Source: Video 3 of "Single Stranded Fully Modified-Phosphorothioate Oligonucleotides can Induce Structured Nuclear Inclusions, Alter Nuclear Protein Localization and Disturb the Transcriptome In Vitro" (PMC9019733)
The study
The authors transfect cultured human cells, mainly primary fibroblasts, with synthetic oligonucleotides of different backbone and sugar chemistries, single-stranded or annealed as duplexes, and examine nuclear proteins, cell survival and gene expression.

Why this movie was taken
It is one of four live recordings comparing treatments: a 2' O-methyl phosphorothioate (PS) oligonucleotide alone, a DNA phosphodiester oligonucleotide, the PS oligonucleotide annealed to a complementary sense DNA phosphodiester strand (this movie, as the printed label says), and transfection reagent alone. The cells are U2OS (human osteosarcoma) with the endogenous SFPQ gene tagged with GFP. Green reports SFPQ, a nuclear RNA-binding protein of the DBHS family found in paraspeckles. Single panel, one green channel. Imaging began immediately after lipid transfection, with one image per hour; the printed clock runs from 1 to 48 h. Scale bar 10 µm. The oligonucleotide sequence and exact dose for this movie are not stated.

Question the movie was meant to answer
What happens to the distribution of SFPQ, and to the number of cells, over 48 h after transfection with the annealed duplex?

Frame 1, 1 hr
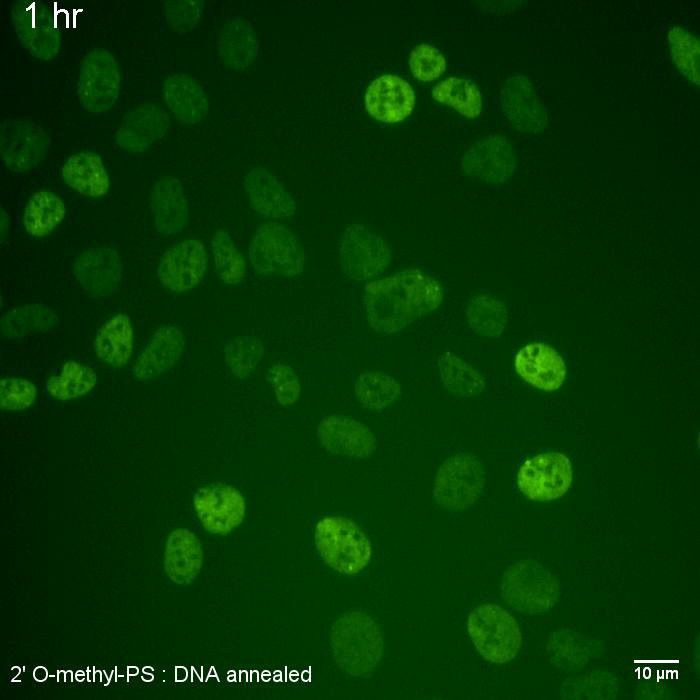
These U2OS cells are at rest with respect to SFPQ, and this frame gives the baseline. SFPQ pairs with its DBHS partners NONO and PSPC1, binds RNA and DNA, and works in transcription, splicing and DNA repair. Most of it is normally mobile in the nucleoplasm, while a fraction gathers on the lncRNA NEAT1 to build paraspeckles.

That arrangement shows here: GFP-SFPQ fills each nucleus, leaves dark gaps that are most likely nucleoli, and concentrates in a few small puncta, probably paraspeckles, clearest in one large, irregular nucleus. The cytoplasm carries no distinct signal. About 45 nuclei are in view, and SFPQ level differs several-fold between neighbours, perhaps through differences in expression or tagged-allele number, with focus also contributing.

In other work, phosphorothioate backbones bind DBHS proteins strongly, and single-stranded PS oligonucleotides can pull them out of paraspeckles into abnormal nuclear structures. The experiment asks whether pairing the PS strand with phosphodiester DNA masks that binding, and whether cells survive and divide. The duplex could also separate, or its DNA strand be degraded, freeing the PS strand later. At 1 h most oligonucleotide is probably still in lipid complexes or endosomes, and I see no large SFPQ inclusions or filaments.

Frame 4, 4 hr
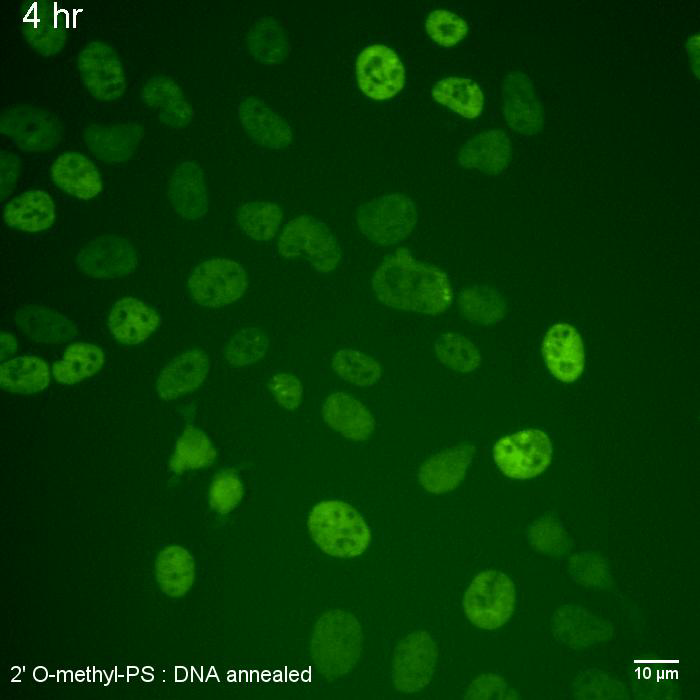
Two cells have divided between 3 and 4 h, so at least these cells passed through mitosis soon after transfection. The bright nucleus near the lower left is replaced by two smaller, neighbouring cells, and a dim nucleus near the lower right by a similar pair. In the brighter pair, GFP-SFPQ also spreads into faint cytoplasmic extensions, and nucleolar gaps are not evident. This fits very early G1: SFPQ released at nuclear-envelope breakdown is still being re-imported, and nucleoli have yet to reform. I read that cytoplasmic signal as a mitotic remnant, not oligonucleotide-driven export, because non-dividing neighbours keep SFPQ nuclear.

In those neighbours SFPQ is largely unchanged. The large irregular nucleus still holds puncta along one edge, while puncta in the big oval nucleus below fade by 3 to 4 h. Paraspeckle loss or a focus shift could explain that. No large inclusions or filaments have formed, though uptake and release of the duplex may still be incomplete.

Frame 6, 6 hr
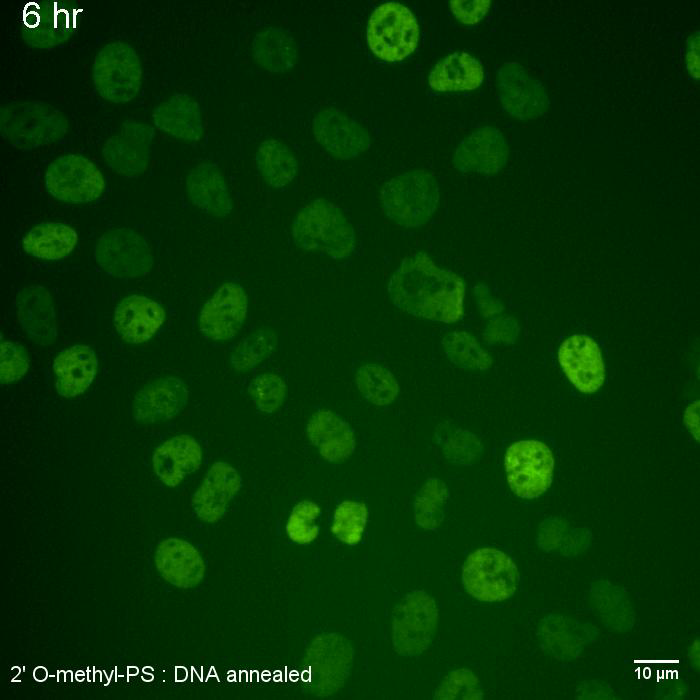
Mitosis continues in the transfected population, and daughter cells restore normal SFPQ localisation. The first bright pair has cleared its cytoplasmic GFP-SFPQ by 5 h and shows nucleoli-like gaps, supporting the earlier reading of delayed re-import after mitosis rather than oligonucleotide-driven export.

Three more cells divide: by 5 h, the tapered cell left of the bright lower-right nucleus and the dim cell beside the large irregular nucleus; between 5 and 6 h, the bright, gap-rich oval nucleus. At 4 h the first two already had even SFPQ without gaps, probably from mitotic release. The newest daughters are compact and notched, with SFPQ already largely nuclear. Several dim daughters are lobed, which may be early-G1 reshaping or imperfect segregation in these chromosomally unstable cells.

Discrete puncta along the large irregular nucleus's edge merge into a diffuse bright rim by 6 h, through paraspeckle change or focus. Other nuclei keep faint puncta, and no large inclusions appear, so disruption or toxicity is not yet evident.

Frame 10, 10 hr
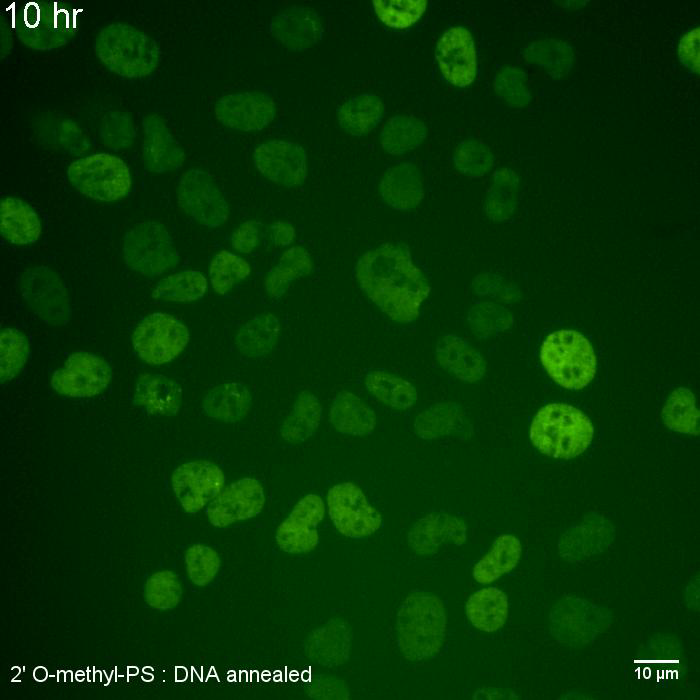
The transfected population keeps cycling, now with a burst of mitoses: at least eight cells divide between 6 and 10 h, about half of them between 8 and 9 h, and nuclei become more numerous. The duplex is therefore not broadly blocking division so far. Before splitting, two dim cells show GFP-SFPQ spread through an enlarged, blurred outline, consistent with release at nuclear-envelope breakdown. Daughters start compact and bright, then expand, and the older ones regain nucleolus-like gaps within hours. One division left of the large irregular nucleus yields a lobed nucleus beside two small bodies, possibly missegregation, which U2OS cells also do untreated.

One dim nucleus at mid-left differs. At 7 h it gains a coil of brighter SFPQ around a nucleolus-like gap, which breaks into puncta that brighten and multiply by 10 h while the nuclear outline turns ragged. This is the first clear SFPQ rearrangement in an interphase cell. SFPQ may be gathering into enlarged paraspeckles through stress, or onto PS strand reaching that nucleus. A neighbour below gains a few edge puncta, but most nuclei stay diffuse. The large irregular nucleus loses its bright rim, so that was transient.

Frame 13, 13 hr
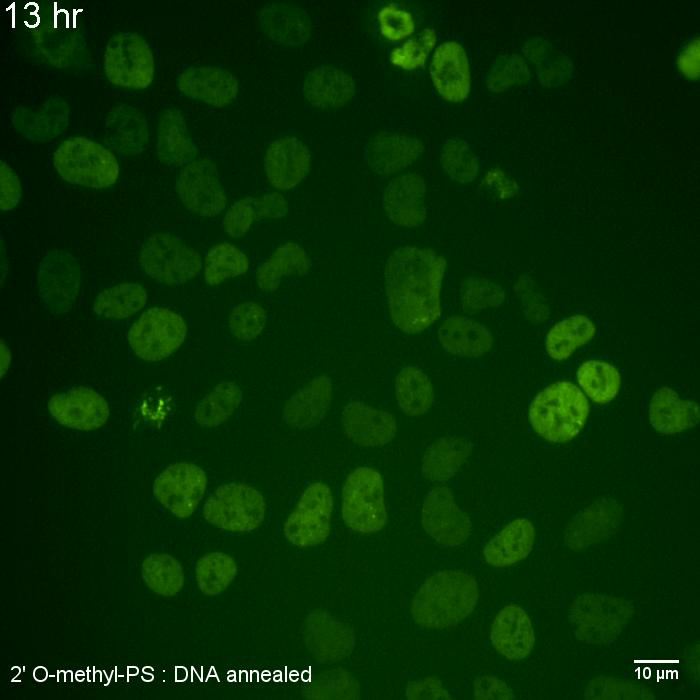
Two fates now separate within the population: most cells keep SFPQ diffuse in the nucleus and continue to divide, while two lose that arrangement. In the ragged mid-left nucleus, diffuse GFP-SFPQ drains away as bright puncta multiply around the nucleolus-like gap, and by 13 h a shrunken cluster remains. A dim nucleus right of centre, oval with gaps at 10 h, shrinks from 11 h and is also granular and punctate by 13 h. Neither resolves into daughters, so these are probably dying nuclei rather than mitoses. PS strand freed in the mid-left cell could be collecting SFPQ: the companion recording of the single-stranded PS oligonucleotide shows a similar strand network by 14 h, whereas I find none in reagent-only cells. Lipid toxicity is therefore a weaker explanation there, but the right-hand nucleus could simply be apoptotic.

Mitosis remains intact elsewhere. One bright right-hand cell leaks SFPQ into its cytoplasm at 11 h and is two gap-bearing daughters by 12 h. At the top, a cell with evenly released SFPQ at 12 h becomes two compact, unevenly filled daughters. The large irregular nucleus regains edge puncta, so its paraspeckle-like foci fluctuate without progressing.

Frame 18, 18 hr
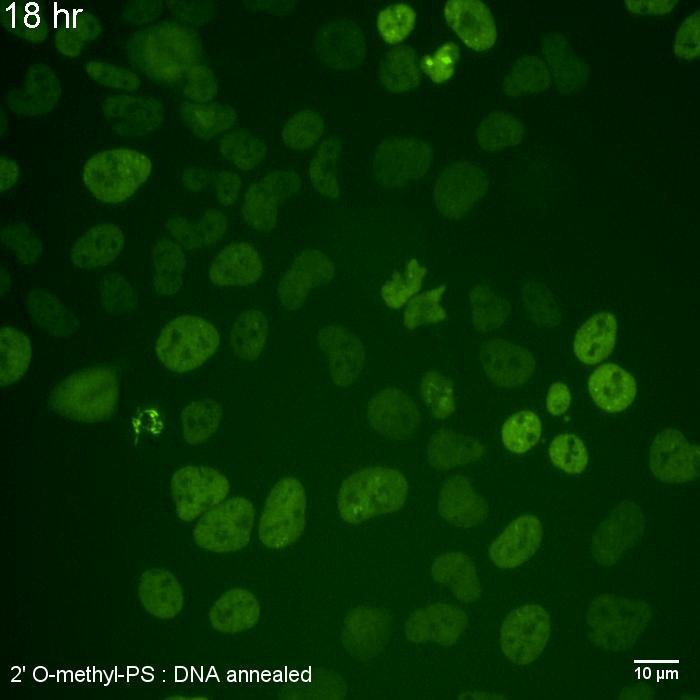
The population keeps dividing, but some divisions are abnormal. The large bright right-hand cell releases SFPQ throughout an enlarged outline at 14 h, forms three masses by 15 h, and has three unequal daughter nuclei plus tiny bodies, probably micronuclei, by 16 h. This suggests a multipolar mitosis, which U2OS cells also undergo untreated. SFPQ re-import and nucleolus-like gaps still return. Two left-hand cells have evenly spread SFPQ at 18 h, so are probably in mitosis.

The large irregular nucleus, intact with edge puncta at 17 h, becomes two smaller jagged bodies by 18 h. A faulty division within the hour is likely, though fragmentation is possible.

Of the two failing nuclei, the right-hand one is gone by 14 h, fitting death, while the mid-left one persists as a condensed network of SFPQ strands and puncta. One top daughter stays compact and clumped, and a small central nucleus turns punctate at 18 h. SFPQ disruption therefore remains confined to a few cells, and whether freed PS strand causes it is unresolved.

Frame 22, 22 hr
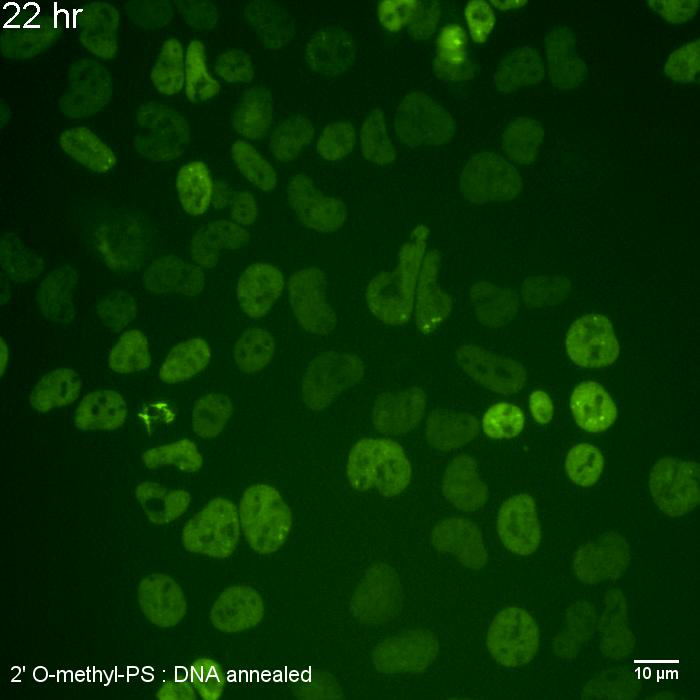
Proliferation continues through 22 h, so the duplex still does not generally arrest these cells. The two left-hand cells with spread SFPQ at 18 h become daughter pairs by 19 h, confirming mitosis. At least four more divisions follow. In one left-hand cell at 21 h, released SFPQ leaves a darker central band, probably a metaphase plate excluding the protein; two gap-bearing daughters follow by 22 h. Another cell nearby has lost its nuclear outline at 22 h, probably entering mitosis.

The large irregular nucleus's two jagged products become smooth, elongated, facing nuclei by 19 h and later regain puncta at one tip. This favours abnormal-looking division over the fragmentation I left open.

Failure remains rare. The small punctate central nucleus collapses to a bright crescent at 19 h, then fades until no longer visible, probably dying. The mid-left SFPQ remnant persists and coarsens into strands, suggesting a stable aggregate. Freed PS strand could nucleate it, but the oligonucleotide is not imaged.

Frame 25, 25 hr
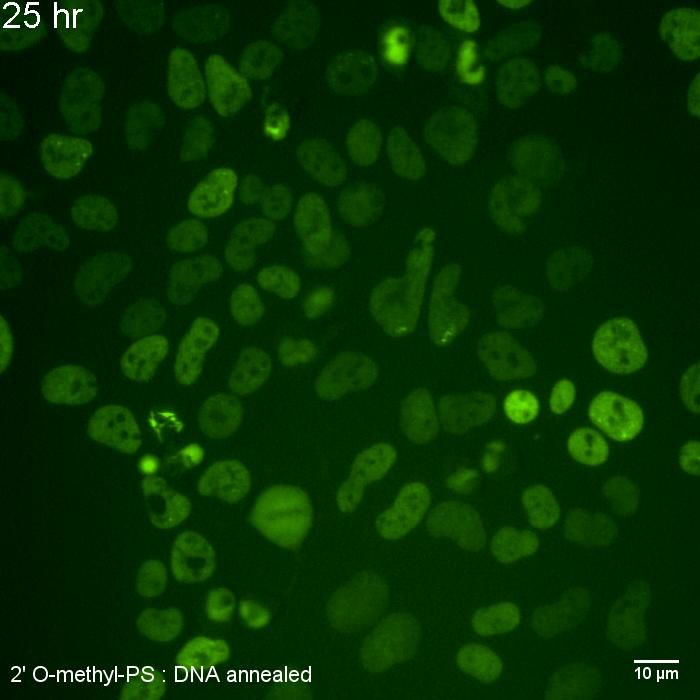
These U2OS cells enter another dense wave of mitosis, while signs of death rise slightly. About ten cells divide between 22 and 25 h, roughly a cell cycle after transfection. The left-hand cell that had lost its nuclear outline yields two nuclei by 23 h, confirming mitosis. One of the large bright lower-left cells divides by 23 h; its neighbour is at metaphase at 25 h, with released GFP-SFPQ flanking a dark plate that probably marks SFPQ-poor chromosomes. The big notched nucleus becomes two lobed daughters by 24 h, which smooth and regain gaps by 25 h. Re-import is therefore intact in most cells.

Four damaged-looking nuclei stand out at 25 h. The two near the top, one compact and one a crescent, are both daughters of the bright cell that divided at 12 to 13 h: one stayed clumped from the start, and its sister, gap-bearing for hours, now condenses too. A shared defect inherited through that mitosis is likely. A newly collapsed ring lies below them, and an irregular left-hand nucleus is now two bright condensed bodies. Apoptosis is likely, though the last could be a faulty division. The mid-left SFPQ strands persist without similar networks elsewhere, so masking by the DNA strand appears largely to hold, if uptake was efficient.

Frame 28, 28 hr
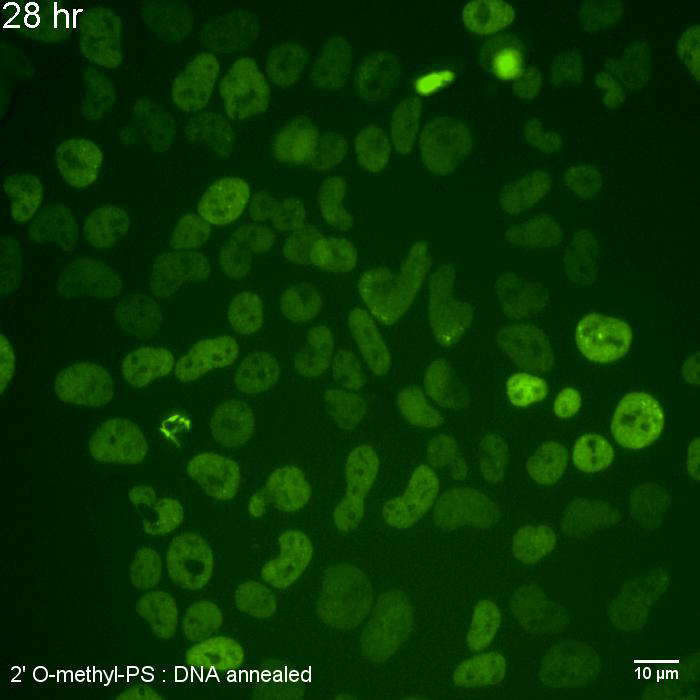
The U2OS population keeps doubling despite scattered death, and about 95 nuclei are now in view against 45 at 1 h. The lower-left metaphase cell yields two daughters by 26 h, confirming that plate; both regain SFPQ-free gaps, though one later carries a small attached lobe, perhaps from missegregation. Two neighbouring right-hand cells also divide by 26 h, and a central cell with SFPQ released at 26 h leaves two daughters. Blurred, compact young pairs from 25 h expand into ordinary G1 nuclei.

Dying cells follow a different course. The two bright left-hand bodies vanish by 26 h, favouring apoptosis over the faulty division I left open. The collapsed ring shrinks at 26 h and is no longer distinct afterward. The two compact top nuclei condense further without re-expanding, so their intense GFP-SFPQ probably reflects nuclear collapse.

The mid-left SFPQ strands persist, still alone, as expected for a stable aggregate. The large pair's edge puncta fluctuate without becoming strands, consistent with paraspeckles.

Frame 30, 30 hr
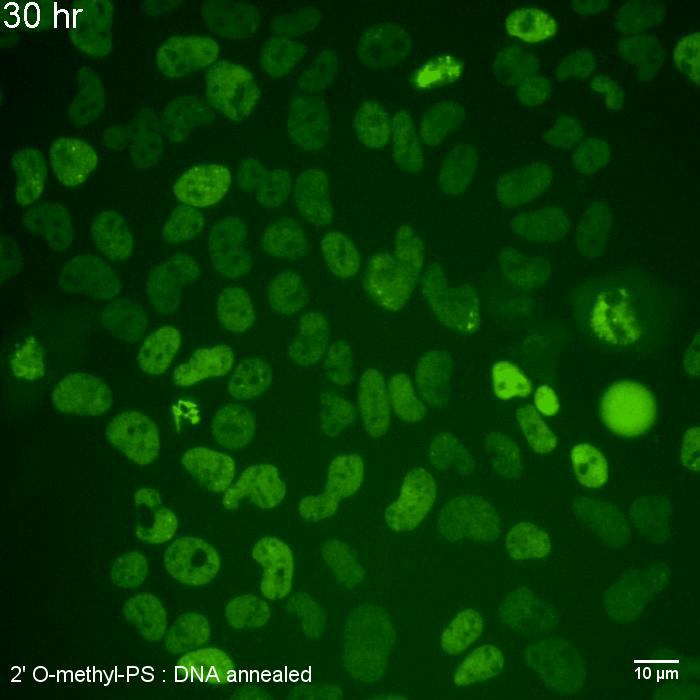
Mitosis continues in dim and bright cells alike. The dim, even nucleus above the large irregular pair becomes two daughters by 29 h, and one big lower nucleus yields two by 30 h. A dim right-hand cell spreads its SFPQ at 29 h and leaves two faint bodies, probably daughters.

Two bright nuclei, one on the right and one at the left edge, are ragged and granular at 30 h, with faint GFP-SFPQ in the surrounding cytoplasm. Late prophase is the likely reason: condensing chromosomes displace SFPQ into clumps between them while the envelope starts to leak, and a bright right-hand cell looked the same at 11 h, an hour before it was two daughters. Leakage around SFPQ aggregates is possible but less likely, because the mid-left nucleus shrank as its aggregate formed and these have not. Below the right-hand one, a neighbour fills an angular outline at 29 h, then rounds into a smooth sphere: probably mitotic rounding, possibly death.

One compact top body vanishes by 29 h, probably a dead cell lost from the layer; its sister loosens into puncta, so condensation there is partly reversible. The mid-left strands persist.

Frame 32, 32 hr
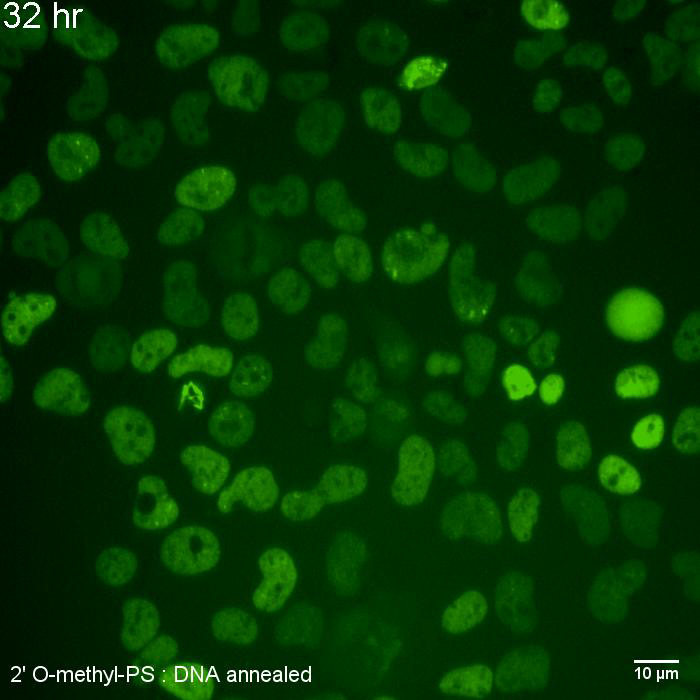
Both ragged bright nuclei of 30 h move on as mitotic cells would. The right-hand one becomes a smooth sphere by 31 h, while the sphere below it divides into two gap-bearing daughters by 32 h. The left-edge ragged nucleus regains a smooth, gap-bearing form by 31 h, perhaps after division, since a second nucleus appears beside it at the field edge. This supports late prophase, when condensing chromosomes displace SFPQ and the nuclear envelope opens, over leakage around aggregates.

The faint right-hand bodies become small nuclei with gaps and puncta, confirming daughters. Two central cells give way to compact or blurred products, probably recent divisions. Two dim left-hand cells now show released SFPQ, one with a metaphase-like dark band, and the big bottom nucleus turns ragged, probably entering mitosis.

True abnormalities remain few: the mid-left strands persist, and the clumped top nucleus stays intense but becomes more even, so its clumping appears partly reversible.

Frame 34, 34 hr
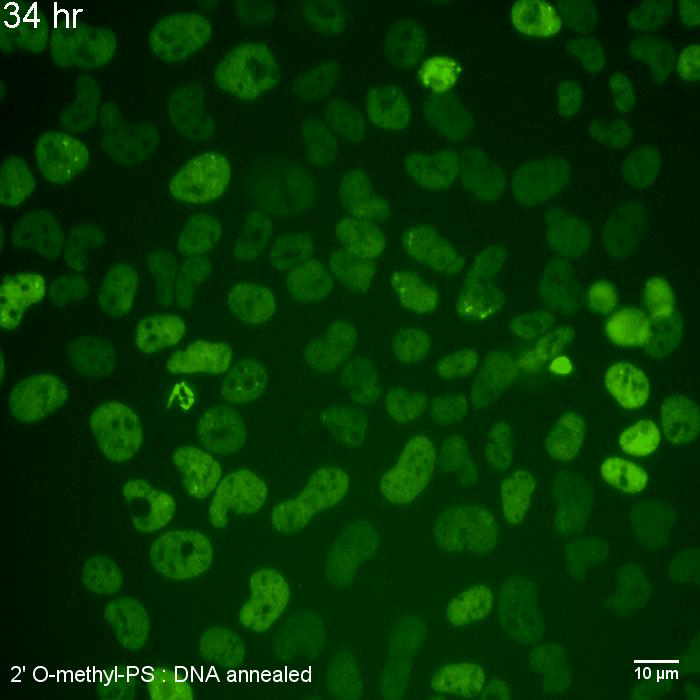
Mitosis stays frequent and mostly succeeds, but one bright cell divides abnormally and two products of an earlier abnormal division are dying. The two dim left-hand cells with released SFPQ and the ragged bottom nucleus each yield two daughters by 33 h, confirming mitosis. The budded member of the large irregular pair also divides by 33 h; its daughters show edge puncta by 34 h, consistent with paraspeckles reforming in G1.

The bright right-hand sphere remains rounded from 31 to 33 h, then gives three unequal, blurred bodies. Delayed mitosis followed by multipolar division is likely, although blebbing death is possible.

The two compact bright nuclei at centre-right are two of the three unequal nuclei made by the multipolar division at 14 to 16 h. One blurs at 33 h and leaves a faint smear, while the other shrinks to a dense body; their sister nearby keeps its gaps. Apoptosis about 18 h after that division fits: in other cells multipolar divisions typically produce inviable progeny, with death tracking net DNA loss (PMC10602348). DNA content is not seen here.

The mid-left SFPQ strands persist, and the clumped top nucleus regains peripheral puncta. No comparable network appears elsewhere.

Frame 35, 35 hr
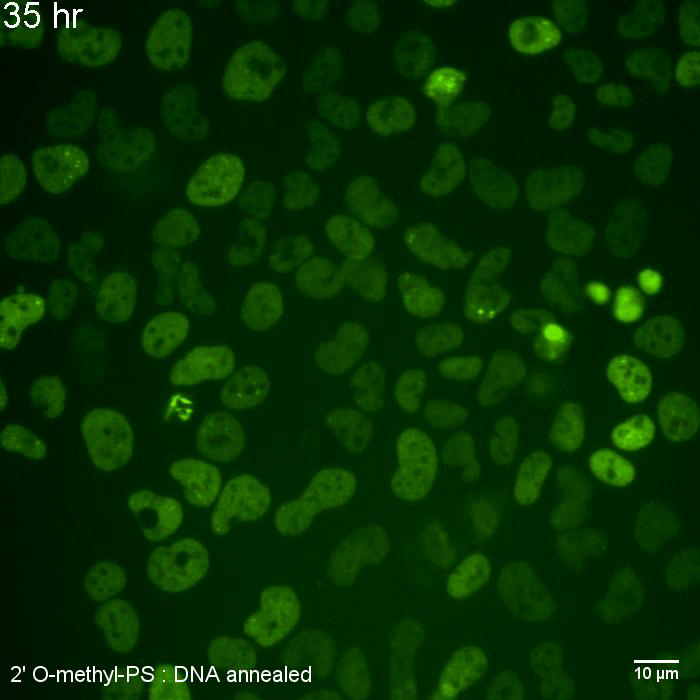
Division still outpaces loss, with at least three cells completing mitosis this hour. The cell left of centre with GFP-SFPQ spread through a large blurred outline yields two dim nuclei, the large oval nucleus at the left edge gives two smaller ones, and the broad, notched nucleus in the lower right gives way to two blurred bodies, probably daughters still re-importing SFPQ. A dim left-hand nucleus fades into a faint, even patch, probably SFPQ release at mitotic entry.

The three bright right-hand bodies become separate, smaller and sharper. Re-import into three nuclei after multipolar division could explain this, but they are smooth and lack clear nucleolus-like gaps, so condensation during death remains possible; expansion would decide. At centre-right, the dense body now sits against a granular, blurred mass, supporting apoptosis.

The clumped top nucleus blurs and loses its distinct peripheral puncta, while the large irregular nucleus's descendant retains fewer foci. The mid-left strands persist, still alone, so widespread SFPQ aggregation remains absent.

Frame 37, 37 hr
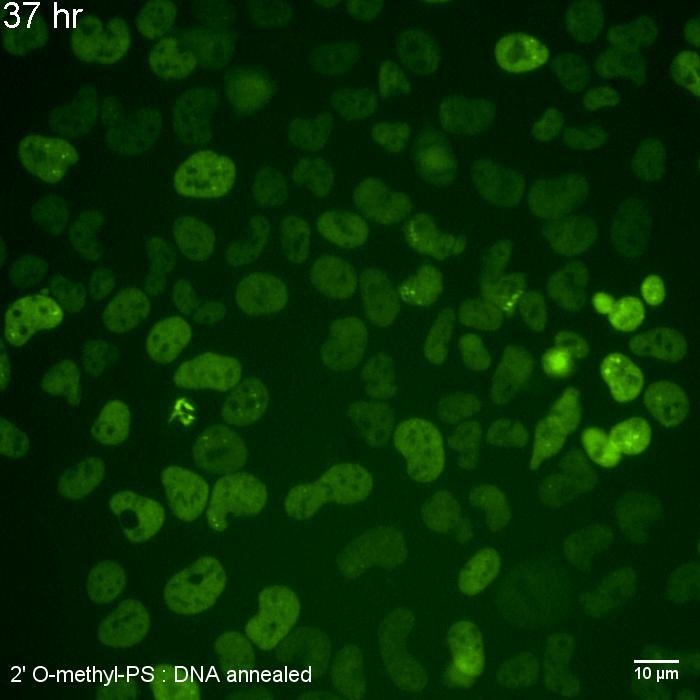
Mitosis remains the main process, and these U2OS cells still redistribute SFPQ reversibly. The large oval left-hand cell releases GFP-SFPQ into an elongated outline at 36 h and has two gap-bearing daughters by 37 h. A dim cell near the left edge and another near the top show metaphase-like bands at 36 h, then daughter pairs. The two blurred lower-right bodies sharpen into nuclei, confirming daughters. A gap-bearing nucleus below the top group blurs and releases SFPQ at 37 h, and a dim lower-right nucleus spreads into a faint patch; both are probably entering mitosis.

The three bright right-hand bodies enlarge slightly, and the biggest gains internal texture. This favours re-import after multipolar division over condensation during death. The centre-right dense body instead rounds up and blurs as its granular surround disappears, consistent with an apoptotic remnant. The clumped top nucleus disappears between 36 and 37 h, so it has probably died and detached.

Puncta become more prominent in three central nuclei, all descendants of the large irregular nucleus. That nucleus already held one-sided foci at 1 h, probably before much oligonucleotide arrived, so paraspeckle growth is likelier than a PS-strand effect. None forms strands like the persistent mid-left aggregate.

